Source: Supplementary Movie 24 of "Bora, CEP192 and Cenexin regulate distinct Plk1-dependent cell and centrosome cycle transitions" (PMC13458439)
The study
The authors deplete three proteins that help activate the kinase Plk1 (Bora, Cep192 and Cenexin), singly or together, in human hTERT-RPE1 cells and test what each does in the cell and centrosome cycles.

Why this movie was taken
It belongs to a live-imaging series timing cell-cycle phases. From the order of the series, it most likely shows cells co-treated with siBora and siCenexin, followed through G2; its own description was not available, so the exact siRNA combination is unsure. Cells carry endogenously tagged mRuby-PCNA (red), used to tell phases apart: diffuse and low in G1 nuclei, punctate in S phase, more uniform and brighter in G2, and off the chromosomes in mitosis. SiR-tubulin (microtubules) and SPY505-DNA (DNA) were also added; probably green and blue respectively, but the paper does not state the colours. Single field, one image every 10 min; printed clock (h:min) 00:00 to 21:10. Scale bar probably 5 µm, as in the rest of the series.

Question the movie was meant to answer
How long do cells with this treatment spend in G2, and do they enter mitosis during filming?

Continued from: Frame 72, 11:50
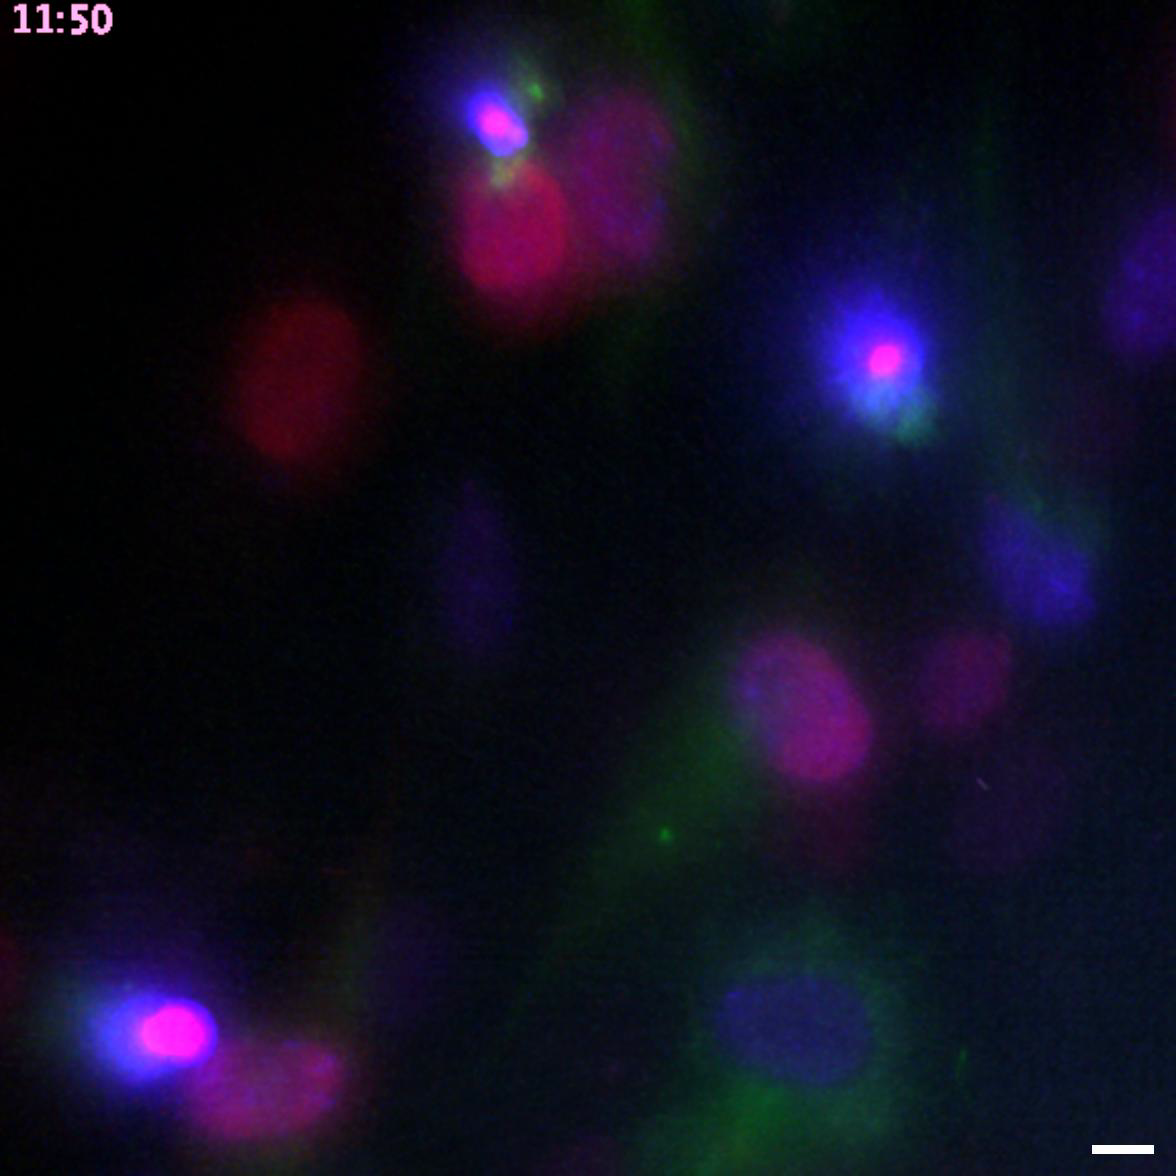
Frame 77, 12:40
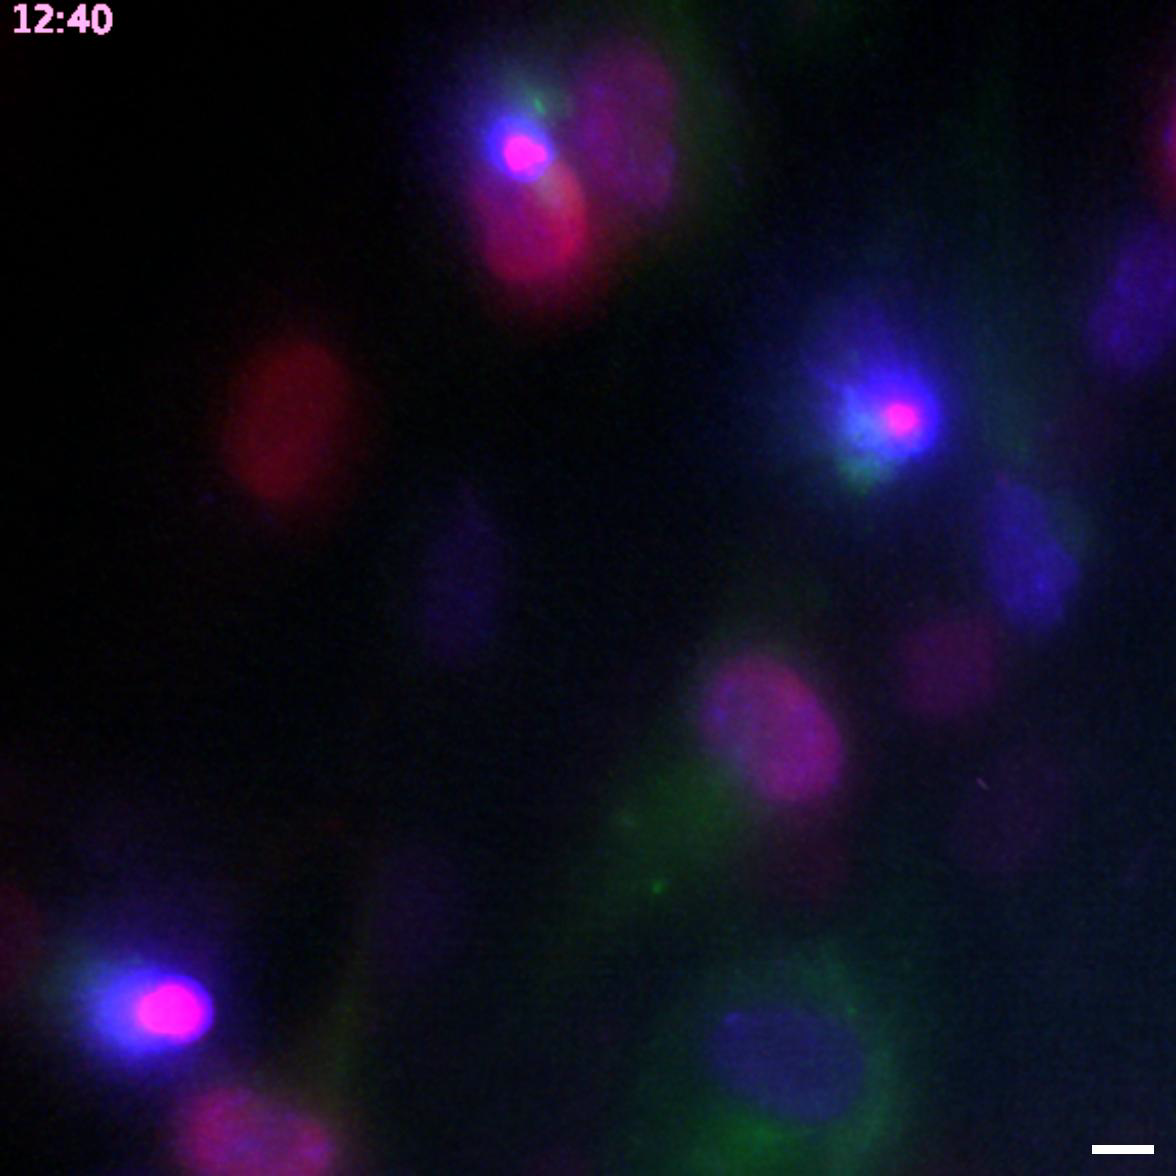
The G2 cells hold in G2, and no cell in the field enters mitosis. The first, near the centre, is now about 12 h 20 min past its loss of PCNA foci, yet its clamp is still nuclear, its chromatin uncondensed and its microtubules in a one-sided interphase array. This fits too little Plk1 activity to trigger Cdk1, but a DNA-damage checkpoint arrest would look the same. The second, about 11 h in, stays smooth beside the upper-left cell, which is only about 1 h 20 min into G2 and keeps bright PCNA without foci.

The first cell's tubulin spot again advances ahead of the nucleus, supporting its being part of this migrating cell, and no second spot stands out, so there is no sign of centrosome separation.

The dead cells stay compact, with no spindle or recovery. The upper-right corpse turns and drifts, probably loosely attached; the upper-left one shifts over the G2 nucleus, either lying on that cell or perhaps being engulfed.

The lower-left cell is the third G2 cell, about 9 h 40 min in. Its PCNA shows broad bright ends without replication foci, so a new S phase is unlikely; it is migrating out of the field past the lower-left corpse.

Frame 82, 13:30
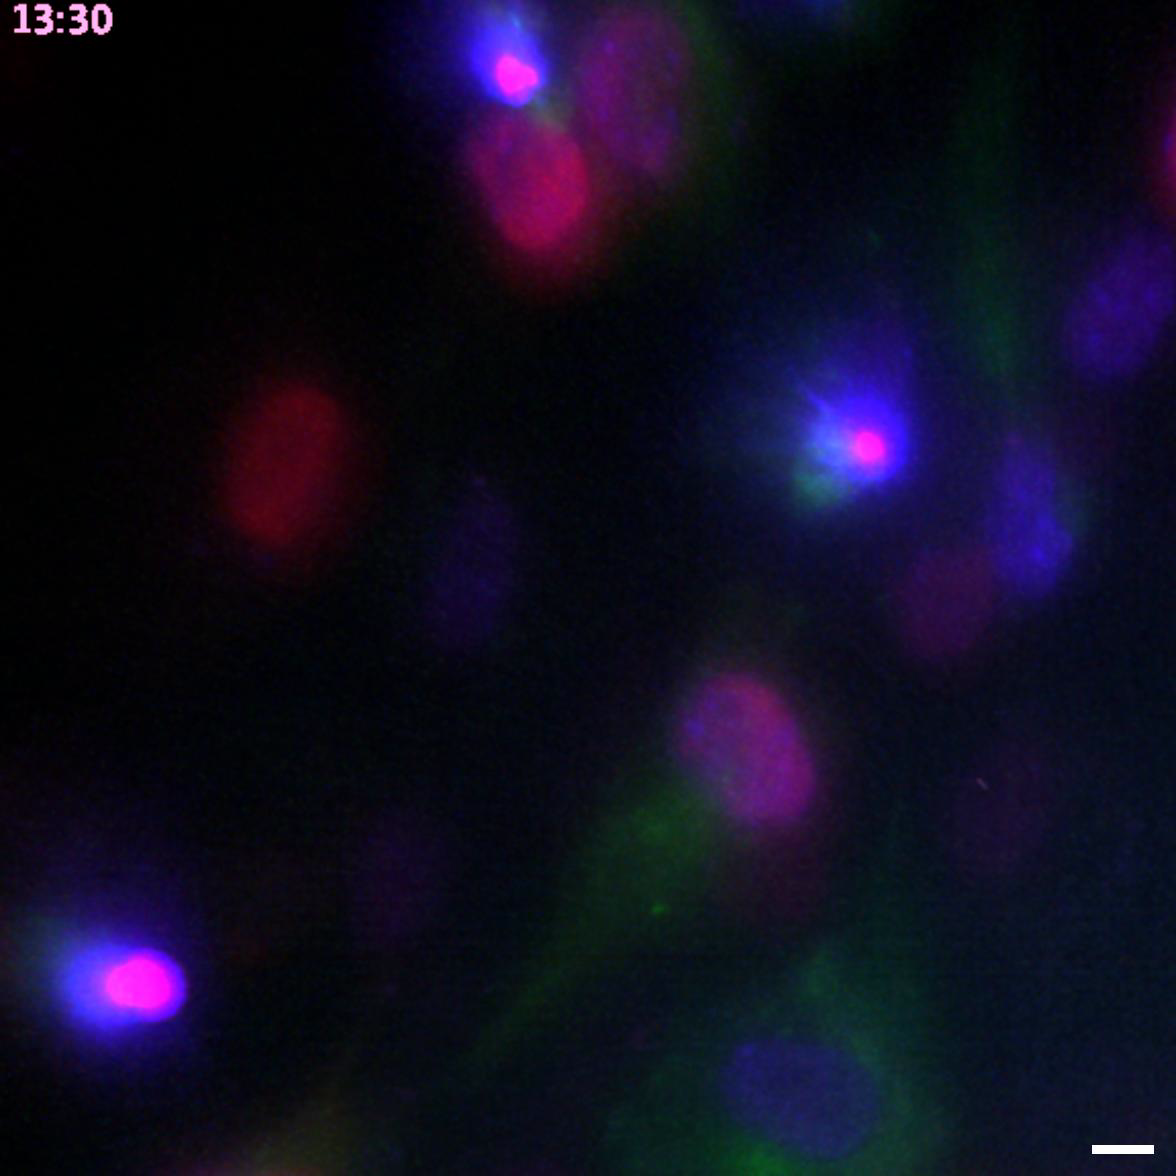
The G2 cells still do not enter mitosis. The first, now about 13 h 10 min past the loss of its PCNA foci, keeps the clamp inside an intact nucleus, with no condensed chromosomes. Its microtubules, far from rebuilding into a spindle, draw into a longer, narrower extension ahead of the nucleus, so the cell seems to be polarising for migration as an interphase cell. This further favours G2 delay or arrest, but cannot separate weak Plk1 activation from a DNA-damage checkpoint. Its tubulin spot stays ahead of the nucleus without gaining on it, and no lasting second spot appears, so there is still no sign of centrosome separation.

The second G2 cell, about 11 h 50 min in, stays smooth and uncondensed beside the upper-left cell. The latter, about 2 h 10 min into G2, keeps bright PCNA without foci. The apoptotic body slides off its nucleus by about 13:10, making overlap likelier than engulfment.

The third cell's nucleus crosses the lower field edge by about 13:30, still uncondensed some 10 h into G2; only a dim cell process remains in view.

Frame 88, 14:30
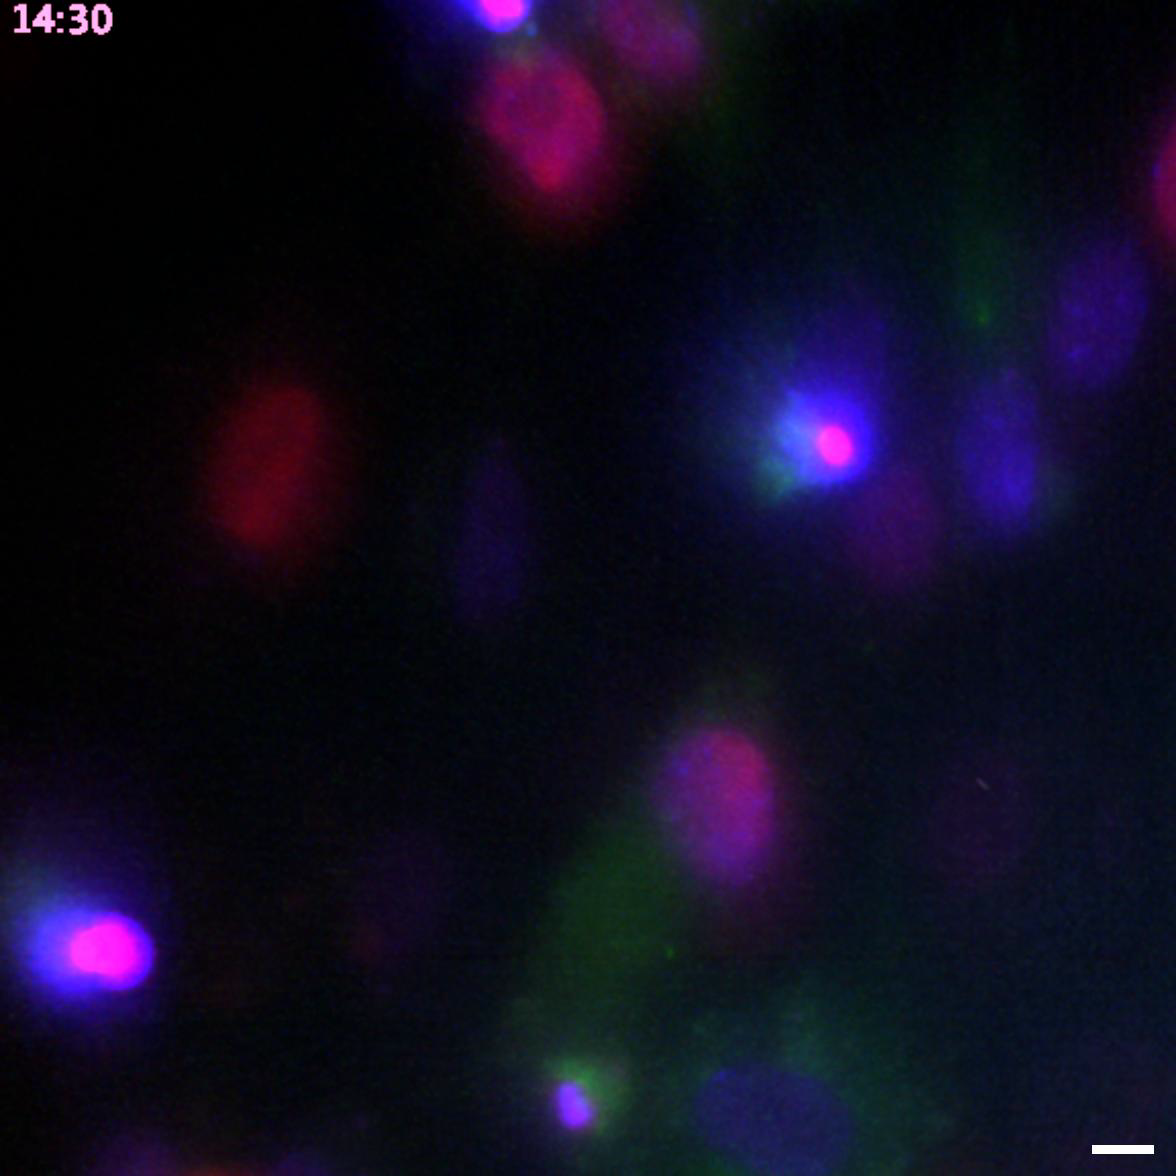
The G2 cells still do not enter mitosis. The first is now about 14 h 10 min past the loss of its PCNA foci, and its clamp remains in an intact nucleus without condensed chromosomes. Its long extension shortens and broadens after 14:10 while the nucleus keeps advancing into it, so the cell is reshaping as a migrating interphase cell and not rounding up for division. The tubulin spot stays ahead of the nucleus and is fainter, with no lasting partner to suggest centrosome separation.

A small, DNA-dense body with a tubulin-rich rim arrives at the tip of that extension, hazy at 14:00 and compact by 14:10. No nucleus was visible there beforehand, so it is probably an apoptotic fragment that drifted in and settled. The extension blunts around the same time, perhaps in response to contact, but the coincidence does not show cause or engulfment.

The upper-left cell, about 3 h 10 min into G2, keeps bright nuclear PCNA, and its wait is still unremarkable. The second G2 cell beside it, about 12 h 50 min in, is uncondensed as both move toward the field edge.

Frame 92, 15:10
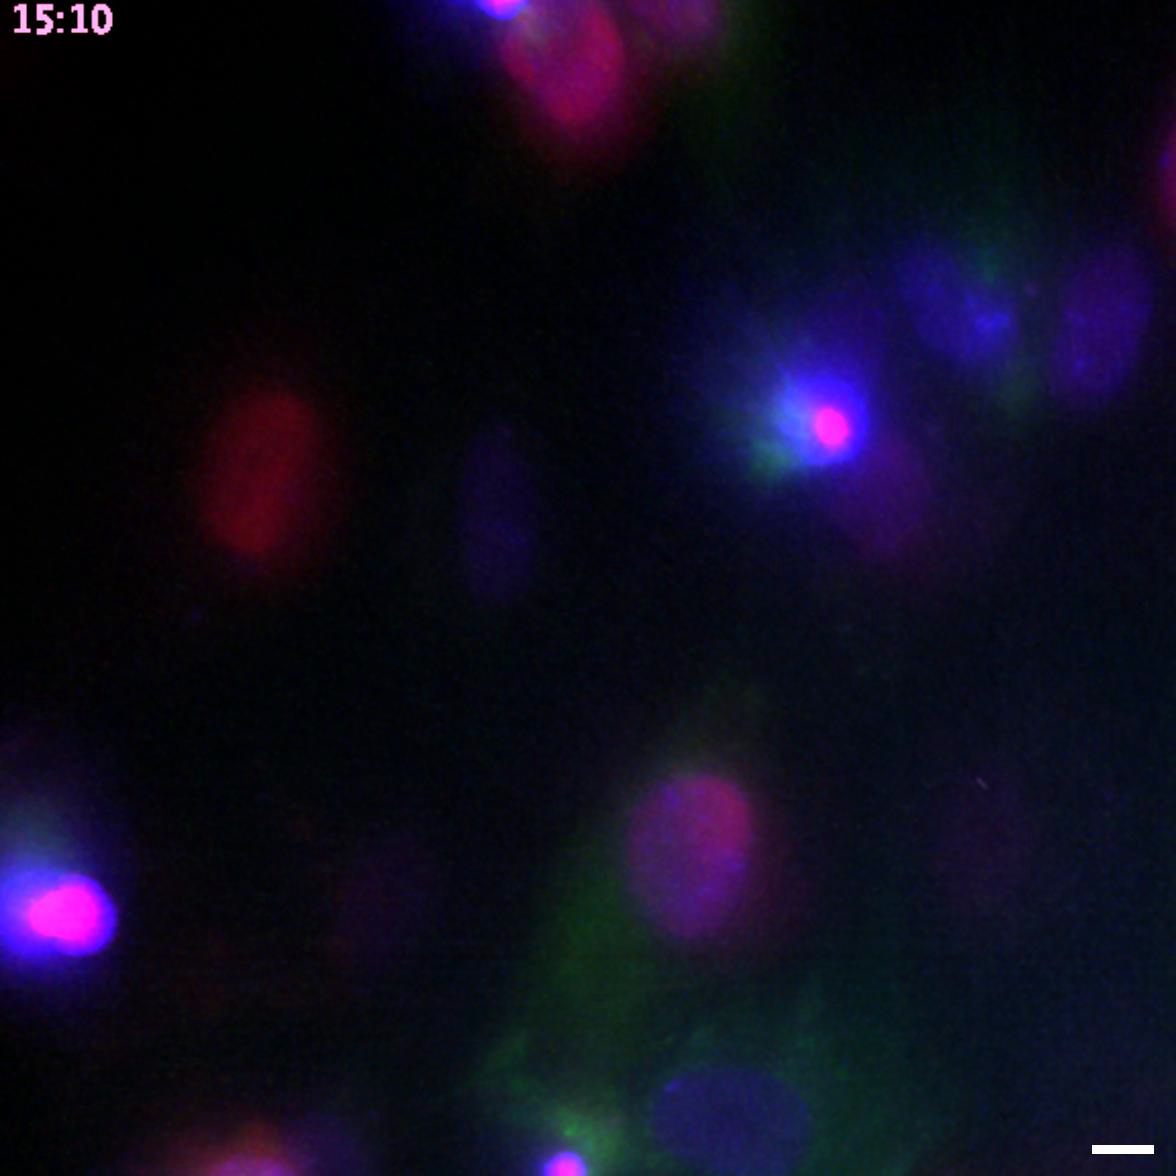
The G2 cells stay in G2. The first is now about 14 h 50 min past the loss of its PCNA foci, yet its clamp stays in an intact nucleus with uncondensed chromatin. Its nucleus advances again as the extension spreads fibrous microtubules at its tip and the apoptotic body slides away, so that contact was temporary and engulfment is less likely. This prolonged wait still fits weak Plk1 activation, but does not exclude checkpoint arrest.

The upper-left cell, about 3 h 50 min into G2, keeps bright PCNA without foci as it migrates toward the field edge. The second G2 cell, beside it and about 13 h 30 min in, is now leaving the field still undivided, so its G2 has only this minimum length.

The clearest change is in the low-PCNA upper-right cell, probably in G1 or quiescent. Its nucleus moves and turns toward the microtubule spot ahead of it, mostly by 14:50, then slows; a trailing microtubule patch lags and catches up after 15:00. This sequence suggests nuclear translocation followed by rear retraction, probably driven by dynein or actomyosin. No spindle forms.

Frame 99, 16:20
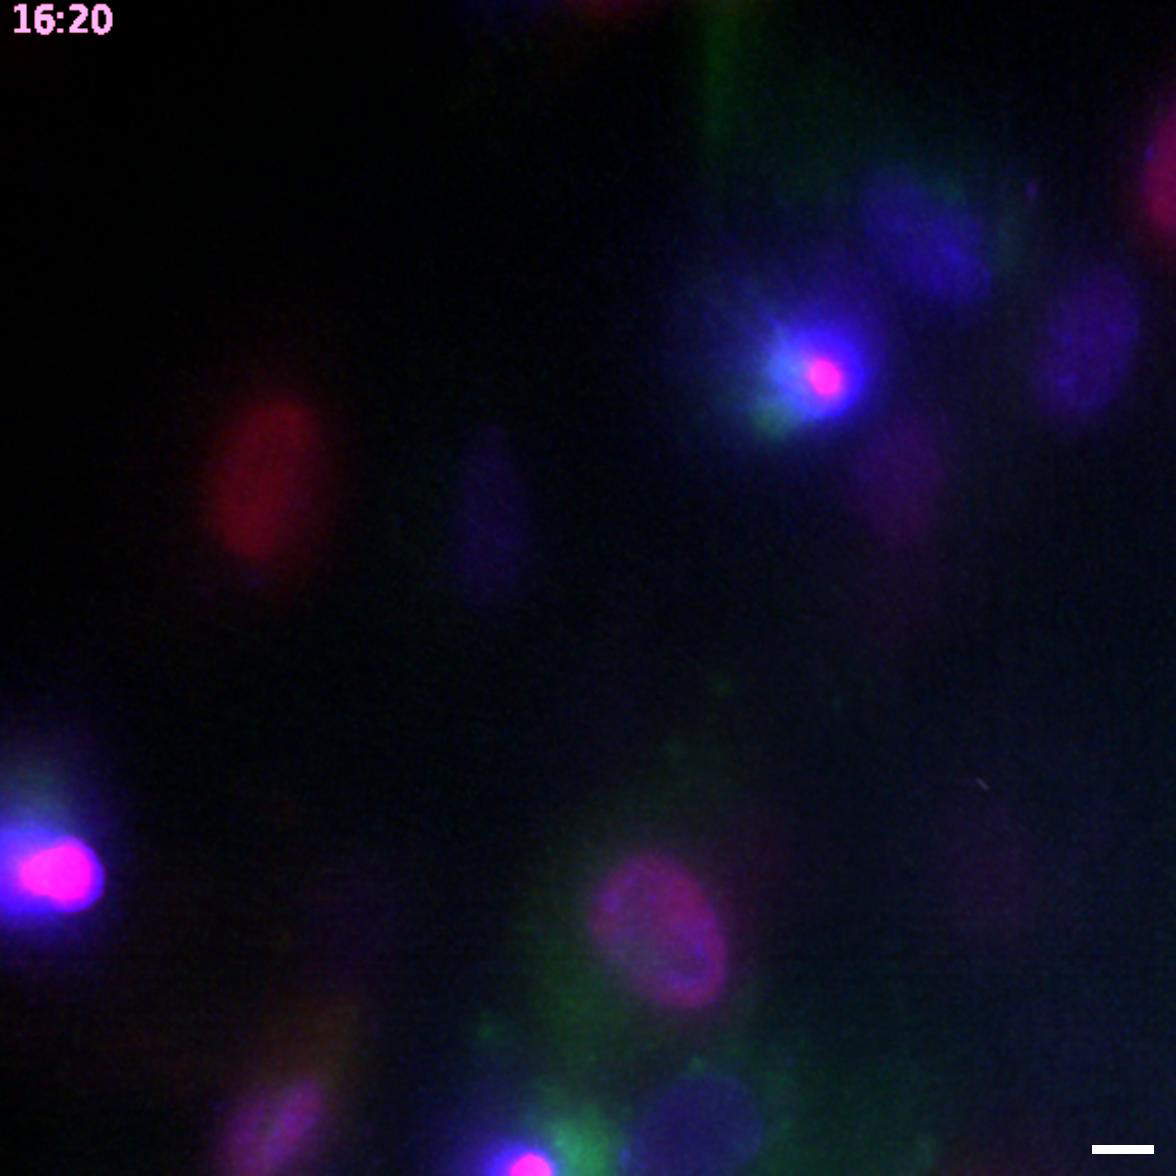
The first G2 cell continues to migrate instead of dividing, about 16 h after its PCNA foci disappeared. Its nucleus moves about 7 µm toward the extension and turns, while the microtubule process behind it thins to faint spots, probably as the rear retracts. PCNA stays nuclear. The nucleus shows a brighter rim and some uneven DNA, but its smooth outline and the absence of a spindle argue against mitotic entry, so delay or arrest remains the best reading, without revealing its cause.

The upper-left cell migrates almost out of view by 16:00. Its PCNA is still nuclear at about 4 h 20 min into G2 (15:40), so its G2 is cut short by loss from view and gives only a minimum length.

An elongated, PCNA-positive nucleus enters at lower left where the third cell left about 2 h earlier. It is probably that cell returning, which would put it about 13 h past its loss of foci and still uncondensed. The upper-right low-PCNA cell resumes nuclear movement. The nearby corpse drifts off an intact, dim-PCNA nucleus, indicating overlap rather than engulfment; followed back, that nucleus is the remaining daughter of the early division, still without replication foci.

